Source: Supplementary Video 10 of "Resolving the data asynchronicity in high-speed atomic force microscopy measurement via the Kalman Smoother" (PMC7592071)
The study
An HS-AFM probe measures height one pixel at a time, line by line, so different parts of one frame are recorded at different times and a moving molecule can look distorted. The authors test statistical filters meant to deal with this, on synthetic and real movies.

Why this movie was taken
It is the raw, unfiltered input for one real example, C. elegans centralspindlin on a surface. The complex contains two copies of the kinesin-6 ZEN4 (motor domain, coiled coil, disordered C-terminal tail) and two of CYK4. A GFP-like domain, mAG, was added to the ZEN4 C-terminus as a shape marker; no fluorescence is imaged. Single panel: colour is measured height (bar 25 to 40, unit not printed; black low, white high), black lines are height contours, axes are pixels (80 × 80, 0.7375 nm each, about 59 nm across). Frame interval is not given. The paper describes 13 frames; this file has 11, and which ones is not stated.

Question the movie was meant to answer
What shape does the molecule show in raw scans, how does it change between frames, and how much noise or distortion is there?

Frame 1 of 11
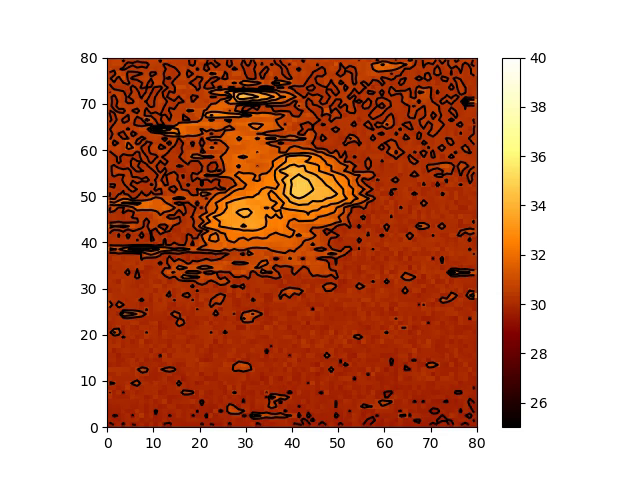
Centralspindlin is a 2:2 assembly of the kinesin-6 ZEN4 and CYK4, a Rho-family GAP. In dividing cells it bundles antiparallel microtubules at the central spindle and helps direct RhoA signalling for cytokinesis. Here one isolated complex sits on a surface without microtubules, so the movie probes its shape and flexibility rather than motor activity. In earlier HS-AFM of mAG-tagged C. elegans complexes the two ZEN4 motors stood as a pair beside a smaller neck mass, while the mAG ends swung on flexible tails; that study used a CYK4 fragment without the GAP domain (PMC4395295), and the fragment used here is not stated.

At this moment the complex presents two joined globular masses with peaks about 10 nm apart. The taller rises roughly 4.5 units above the surface and the other about 3.5, with a saddle near 2.6 between them. They are probably the paired motors, whose spacing with CYK4 bound was 12 ± 3 nm in that study, but a motor and the neck mass could look similar. A fainter ridge, a little over 1 unit high, runs at least 12 nm from the lower mass, consistent with coiled coil or a loosely held segment. It ends near a tall streak only a few scan lines thick, which could be a mobile domain such as mAG caught briefly under the probe, or a tip-tracking error. A low skirt, about 0.7 unit high, lies on the opposite side, where CYK4 coiled coil was sometimes seen in that study; its identity is open. Much of the contour speckle on bare surface is height noise.

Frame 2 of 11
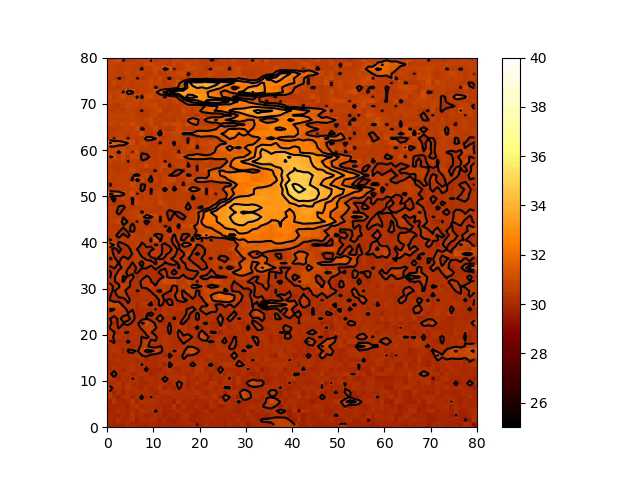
The complex keeps its two-domain core anchored while the material extending from it moves. Both peaks stay within about a nanometre of their earlier positions and heights, so they are probably folded domains held to the surface. The taller one gains a shoulder on the side facing the extension, about 1 unit higher than before, perhaps because a neighbouring segment has settled against it. The saddle between the masses rises by no more than about 0.2 unit, too little to read as packing.

The extension is now broader and higher, roughly 2 units, with edges that jump from one scan line to the next, as expected if a flexible segment swings while the probe crosses it. The far feature returns about 20 nm from the core, now several lines thick and some 20 nm long. Its recurrence favours a tethered mobile domain, possibly mAG on the ZEN4 tail, over an isolated tracking error, but its sheared, abruptly cut outline is probably motion smear rather than true shape.

The skirt opposite keeps its height of about 0.7 unit above the local surface. Its broken contours come from the surface drifting across a contour level, so low material probably still lies there.

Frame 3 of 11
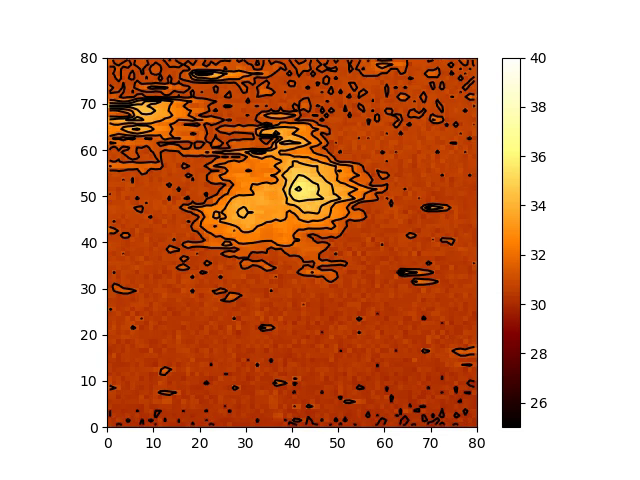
The outlying part of the complex has swung sideways while the core holds still. The two core peaks stay within about a nanometre of their earlier positions, but the far feature now lies roughly 10 to 15 nm from where it was. It is still about 22 nm from the lower mass and peaks a little over 3 units above the surface. A similar distance at a new angle suggests a folded domain pivoting on a flexible tether, probably mAG on a ZEN4 tail, and makes a fixed surface contaminant less likely. Its ragged lines and truncation at the field edge hide its true size.

A streak only two or three lines thick remains near the old site. It could be the same domain caught at another moment of the scan, the second mAG, or a tracking error.

Next to the core, the extension has shortened to a compact lump about 9 nm from the taller mass, about 3 units high with an abrupt edge. That is as tall as the far feature, so it may be a second folded domain, such as the other mAG, close to the core. The shoulder seen earlier has receded only partly. Only faint, broken material links the lump to the far domain, as expected for a disordered chain moving too fast to trace.

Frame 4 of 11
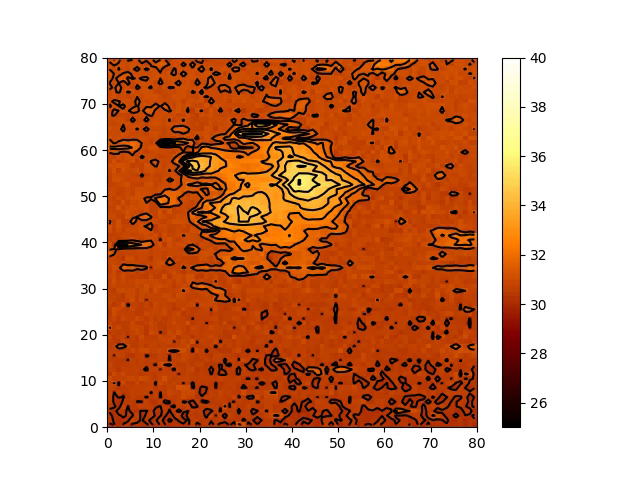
The complex appears to have drawn its outlying part inward, while its two-domain core stays anchored to within about a nanometre. The far site is now bare, and a compact bump a little over 3 units high sits roughly 11 nm from the lower mass, about half the earlier distance and in nearly the same direction. If this is the same domain, probably mAG, its disordered ZEN4 tail has coiled up rather than swung, so the tether is not a rod of fixed length, as the similar distances in frames 2 and 3 might have suggested. The far domain could instead have slipped out of the scan, leaving the second mAG in view. The bump's steep near-vertical side and long taper partly reflect tip lag.

A second tall feature, only a few scan lines thick, caps the extension about 10 nm from the taller mass, close to the lump seen there in frame 3. It could be the other mAG or the same one recorded twice. Low material now bridges the bump to the core. The taller mass's shoulder keeps the height it had in frame 3, so the core shows no new contact of its own.

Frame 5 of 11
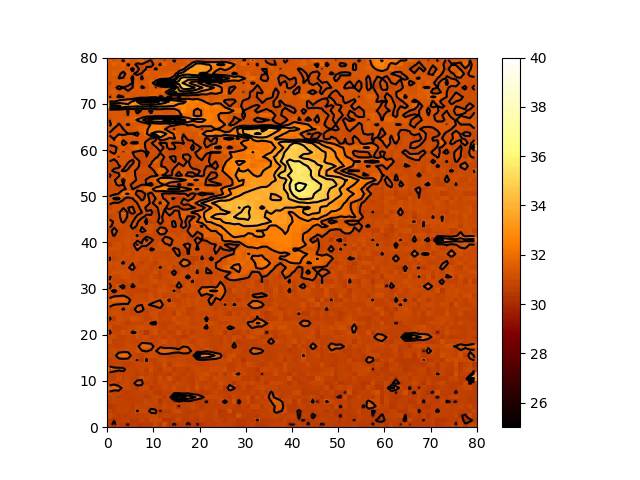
The complex has probably paid its outlying domain back out, while the core stays anchored. The compact bump near the lower mass is gone, and a tall feature, about 4 units high, now sits some 22 nm from that mass, near the reach seen in frames 2 and 3. If it is the same domain, probably mAG, the compaction in frame 4 was reversible, as expected for a disordered ZEN4 tail, though exchange with the second mAG remains possible. Its stacked, offset streaks suggest movement between scan lines, so its outline is unreliable.

The thin cap about 10 nm from the taller mass persists in nearly the same place. That favours a second, less mobile element over one domain recorded twice, without identifying it.

Within the core, the taller mass's shoulder has grown by about half a unit into a ridge toward the extension, probably by a neighbouring segment packing against it. The saddle between the masses stays level to within about 0.1 unit, so that packing does not reach it. The low skirt opposite also holds steady, at somewhat under 1 unit.

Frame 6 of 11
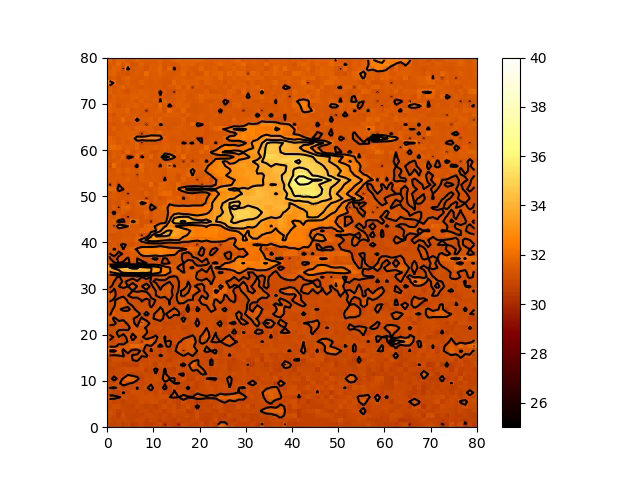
The complex has probably swung its outlying domain around the anchored core. The site about 22 nm from the lower mass is bare, while a tall streak now lies about 20 nm from that mass in a direction roughly a quarter-turn away. A new arm, mostly 1 to 2 units high with a crest near 3, reaches some 13 nm from the lower mass toward it. This suggests a ZEN4 tail, or another flexible segment, pausing on the surface with mAG near its end. The streak is only two or three scan lines thick and cut by the field edge, so a tracking error or the second mAG remains possible.

Both core peaks stay within about a nanometre. The thin cap near the taller mass is gone as a separate feature, and that mass now has a bent shoulder reaching about 7 nm from its peak, joined to material filling the space beside the saddle. The mobile element there has probably packed against the core, so the cap was less persistent than frame 5 suggested. The opposite skirt shows gaps but is still raised above the bare surface.

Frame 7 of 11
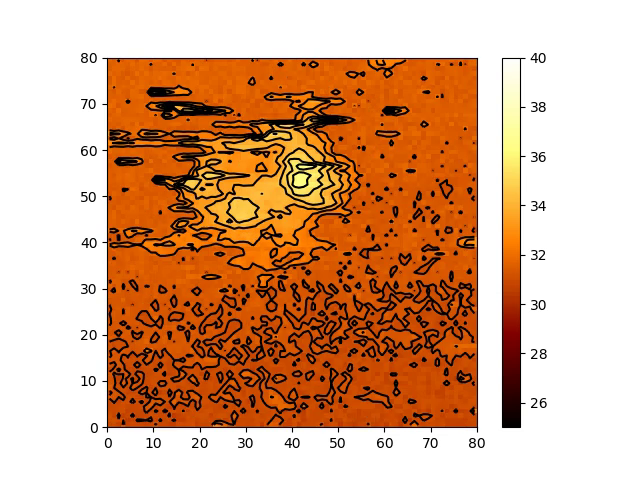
The complex's outlying material is now moving faster than the probe can trace, while its two-domain core stays within about a nanometre. The site of frame 6's streak is bare and the low arm beside the lower mass has thinned to a ragged fringe, so that contact was brief. In their place, several tall streaks, each only one to three scan lines thick, lie mostly on the side the extension faces, the farther ones some 18–22 nm from the lower mass. One or both mAG domains, swinging on disordered ZEN4 tails, would probably be caught repeatedly in this way; streaks cannot be counted as separate domains, and some may be tracking errors.

The taller mass has lost part of its bent shoulder, about a third of a unit. A rim about 3 units high at its crest still joins it to the extension, at the radius of the lump and cap seen in frames 3 to 5, and a small bump of similar height stands about 8 nm from the lower mass. The pocket between them and the core barely changes depth, so mobile material has gathered around the core without clear packing or loosening inside it. The opposite skirt is more continuous.

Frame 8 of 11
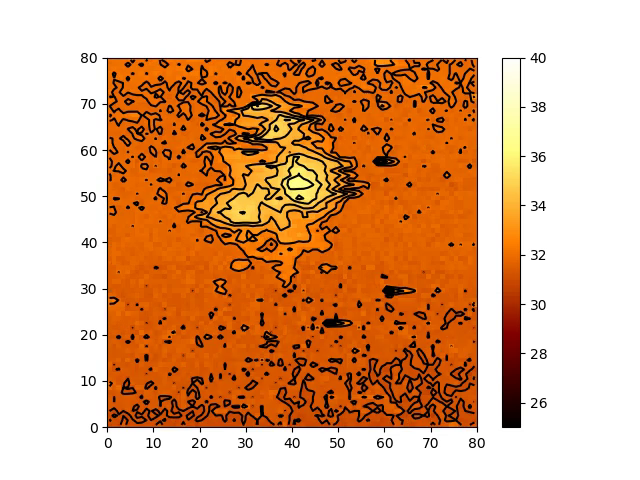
The complex has probably pulled much of its mobile material back beside the core. The tall streaks far out on the extension side are gone, and a lump about 3 units high, several scan lines thick, now stands some 9 nm from the taller mass, with a smaller crest about 5 nm beyond it. A domain traced over consecutive lines has slowed or paused, so this may be mAG on a coiled ZEN4 tail or a folded segment of the complex. The lump stands almost exactly where one stood in frame 3, and within about 3 nm of the cap in frames 4 and 5, which hints at a recurring contact rather than a one-off position.

Both core peaks stay within about a nanometre. The small bump beside the lower mass is gone. The saddle rises by at most 0.3 unit, no more than the core peaks vary from frame to frame, so repacking between the masses is not shown. The opposite skirt drops to about half its earlier height.

Isolated one- or two-line spikes now lie on the other side, some 14–24 nm from the taller mass. They could be a second mAG still swinging, but without visible connection, tracking errors are equally plausible.

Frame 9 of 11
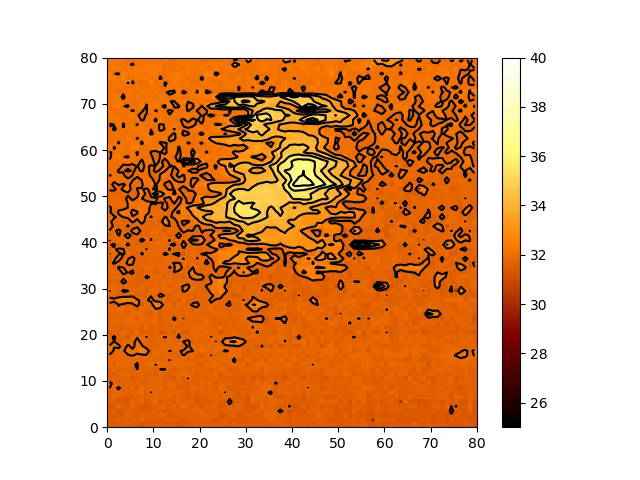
The complex's mobile material has spread out around the anchored core, both peaks of which shift by only about a nanometre. The lump that paused beside the taller mass in frame 8 has broken into small crests and steep one- or two-line features across an extension now nearly 20 nm wide. Its far side ends abruptly along a straight edge about 18 nm long. A segment, perhaps with mAG, probably arrived or left between scan lines, so that width is not a true outline.

Within the core the saddle only looks fuller because the whole surface has risen. Measured from the surface it stays near 2.8 units, about as in frame 8, so nothing new need have packed between the two masses.

The opposite skirt is broader and higher than in frame 8, back to about 0.8 unit, beyond what baseline drift explains, so flexible material probably occupies that side too. A tall one- or two-line streak lies just beyond it, about 14 nm from the taller mass, and a weaker spike recurs near a frame 8 position. This modestly favours a second swinging mAG, though tracking errors remain possible.

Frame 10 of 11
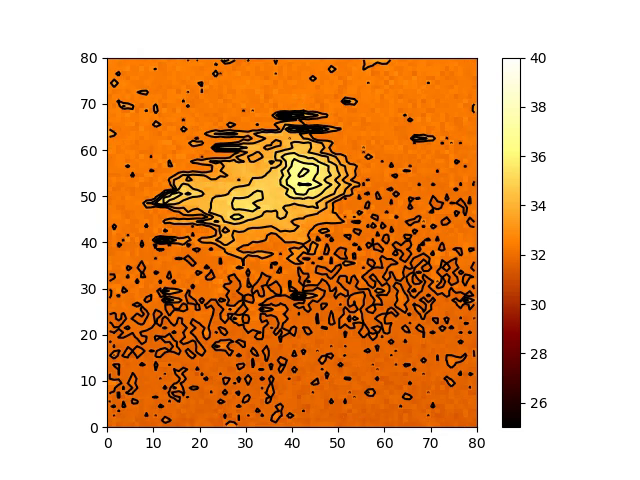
The complex has probably shifted flexible material from the extension beside its taller mass to the outer side of its lower mass. The broad extension of frame 9 has shrunk to a short shoulder, and a new lobe, about 2 to 3 units high, joins the lower mass and reaches some 15 nm from it. The lobe spans roughly ten scan lines, so a segment has slowed there: possibly mAG on a coiled ZEN4 tail, or a folded part of the complex. A second tail moving independently would look the same.

One- or two-line streaks remain 7 to 11 nm from the taller mass, with others flanking the lobe, so some material is probably still mobile on both sides. Isolated spikes farther out have changed position, which leaves tracking errors plausible.

Both core peaks stay within about a nanometre, and the saddle sits near 2.6 units above the surface, as it did in frame 1, so the rearrangement outside leaves the core itself unchanged. The opposite skirt has drawn in, although baseline drift there would tend to enlarge it.

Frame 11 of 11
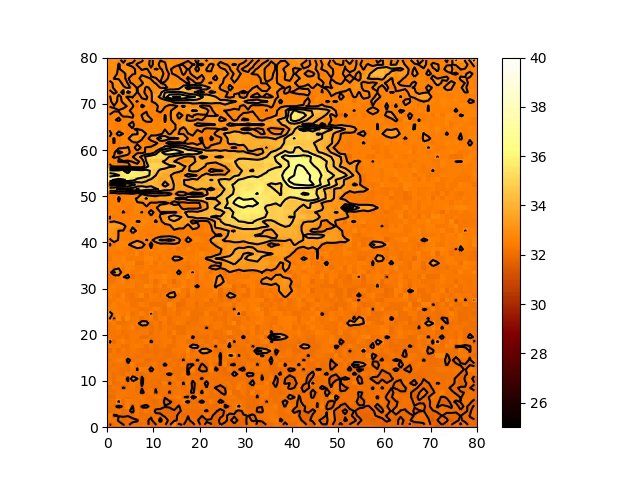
The complex has probably paid its lobe back out, while both core peaks again stay within about a nanometre. Frame 10's lobe beside the lower mass is replaced by a tall feature about 20 nm from that mass, near the reach seen in earlier frames, with a broken ridge leading back toward the core. This fits mAG on a disordered ZEN4 tail that coils and extends, though the field edge cuts the feature off.

A second bump, about four scan lines thick, stands some 10 nm from the taller mass, the same distance as the features in frames 3, 4, 5 and 8 but several nanometres around from them. It supports a recurring position near the core, though one with some freedom rather than a fixed site. Two multi-line features nearly 30 nm apart modestly favour two mobile domains, but one domain could be caught twice.

The opposite skirt has risen again, to nearly 1 unit above the local surface, so low flexible material probably lies there once more. The saddle stays within its earlier range. Across these raw frames the two-domain core is reproducible and the skirt recurs at varying height; the rest is motion sampled line by line.

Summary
Centralspindlin combines folded domains with disordered ZEN4 tails, so parts of one complex can stay put while others swing. Times are frame numbers, as no interval is given; similar molecules were earlier imaged at 100–200 ms per frame (PMC4395295). Through frames 1–11 a two-domain core held its shape: two masses about 10 nm apart, roughly 5 and 3.5 units high. Small shifts, mostly shared by both peaks, added up to about 2 nm, probably drift. The saddle stayed about 2.5–2.9 units above the surface; its apparent filling in frames 9–10 is the rising surface, not packing.

Around the core, a probable mAG on a ZEN4 tail appeared about 20 nm from the lower mass (frames 2–3), near 11 nm (4), far out again (5), then at a new angle (6). In frame 7 the material was mostly streaks, too fast to trace. A lump paused beside the taller mass (8), the extension spread (9), a lobe formed beside the lower mass (10), and a far feature returned (11). A low skirt opposite the extension was present throughout, lowest in frames 3, 8 and 10. No domain is identified directly.

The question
Partly answered. The raw scans show a reproducible two-lobed core in every frame, with a variable periphery: extended in frames 2, 3, 5 and 11, compact in frame 4, and spread in frame 9. The path of the tails and the number of mobile domains remain unresolved.

Distortion is heaviest where material moves: one- to three-line streaks (frames 1, 6, 7), a straight cut edge (9), and sheared or field-cut features (3, 11). Static noise is smaller, about 0.2 unit, but the bare surface rises about 2 units between frames 1 and 11, so absolute heights and contours mislead. Some isolated spikes may be tracking errors.

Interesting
1. The two core masses stay unequal by about 1 to 1.7 units although the complex is 2:2. Their spacing matches the two ZEN4 motors with CYK4 bound, 12 ± 3 nm (PMC4395295), so they may be equal motors adsorbed differently, or one motor beside the neck mass. The difference is secure; its cause is not. Test: image many molecules and motor-deleted complexes, and watch for the wider spacing that study saw after CYK4 detached.

2. Material recurs 9–10 nm from the taller mass (frames 3, 4, 5, 8, 11), spread over several nanometres around it. This could be a weak contact between a tail or mAG and the core, a short tether, or a sticky surface patch. Low to moderate confidence. Test: measure dwell times with mAG removed, at different salt concentrations and on other surfaces.

3. The probable mAG feature ranges from about 11 to 22 nm from the lower mass, suggesting a tail that coils and extends; exchange between two tails could mimic this. Moderate confidence in flexibility, low in one tail's identity. Test: shorten the tail, label only one ZEN4 copy, and scan faster over a wider field. Phosphomimetic tails could show whether reach is regulated.

4. The skirt lies where earlier work sometimes saw the CYK4 coiled coil, opposite the ZEN4 tail (PMC4395295). Low confidence. Test: see whether it disappears without that coiled coil.

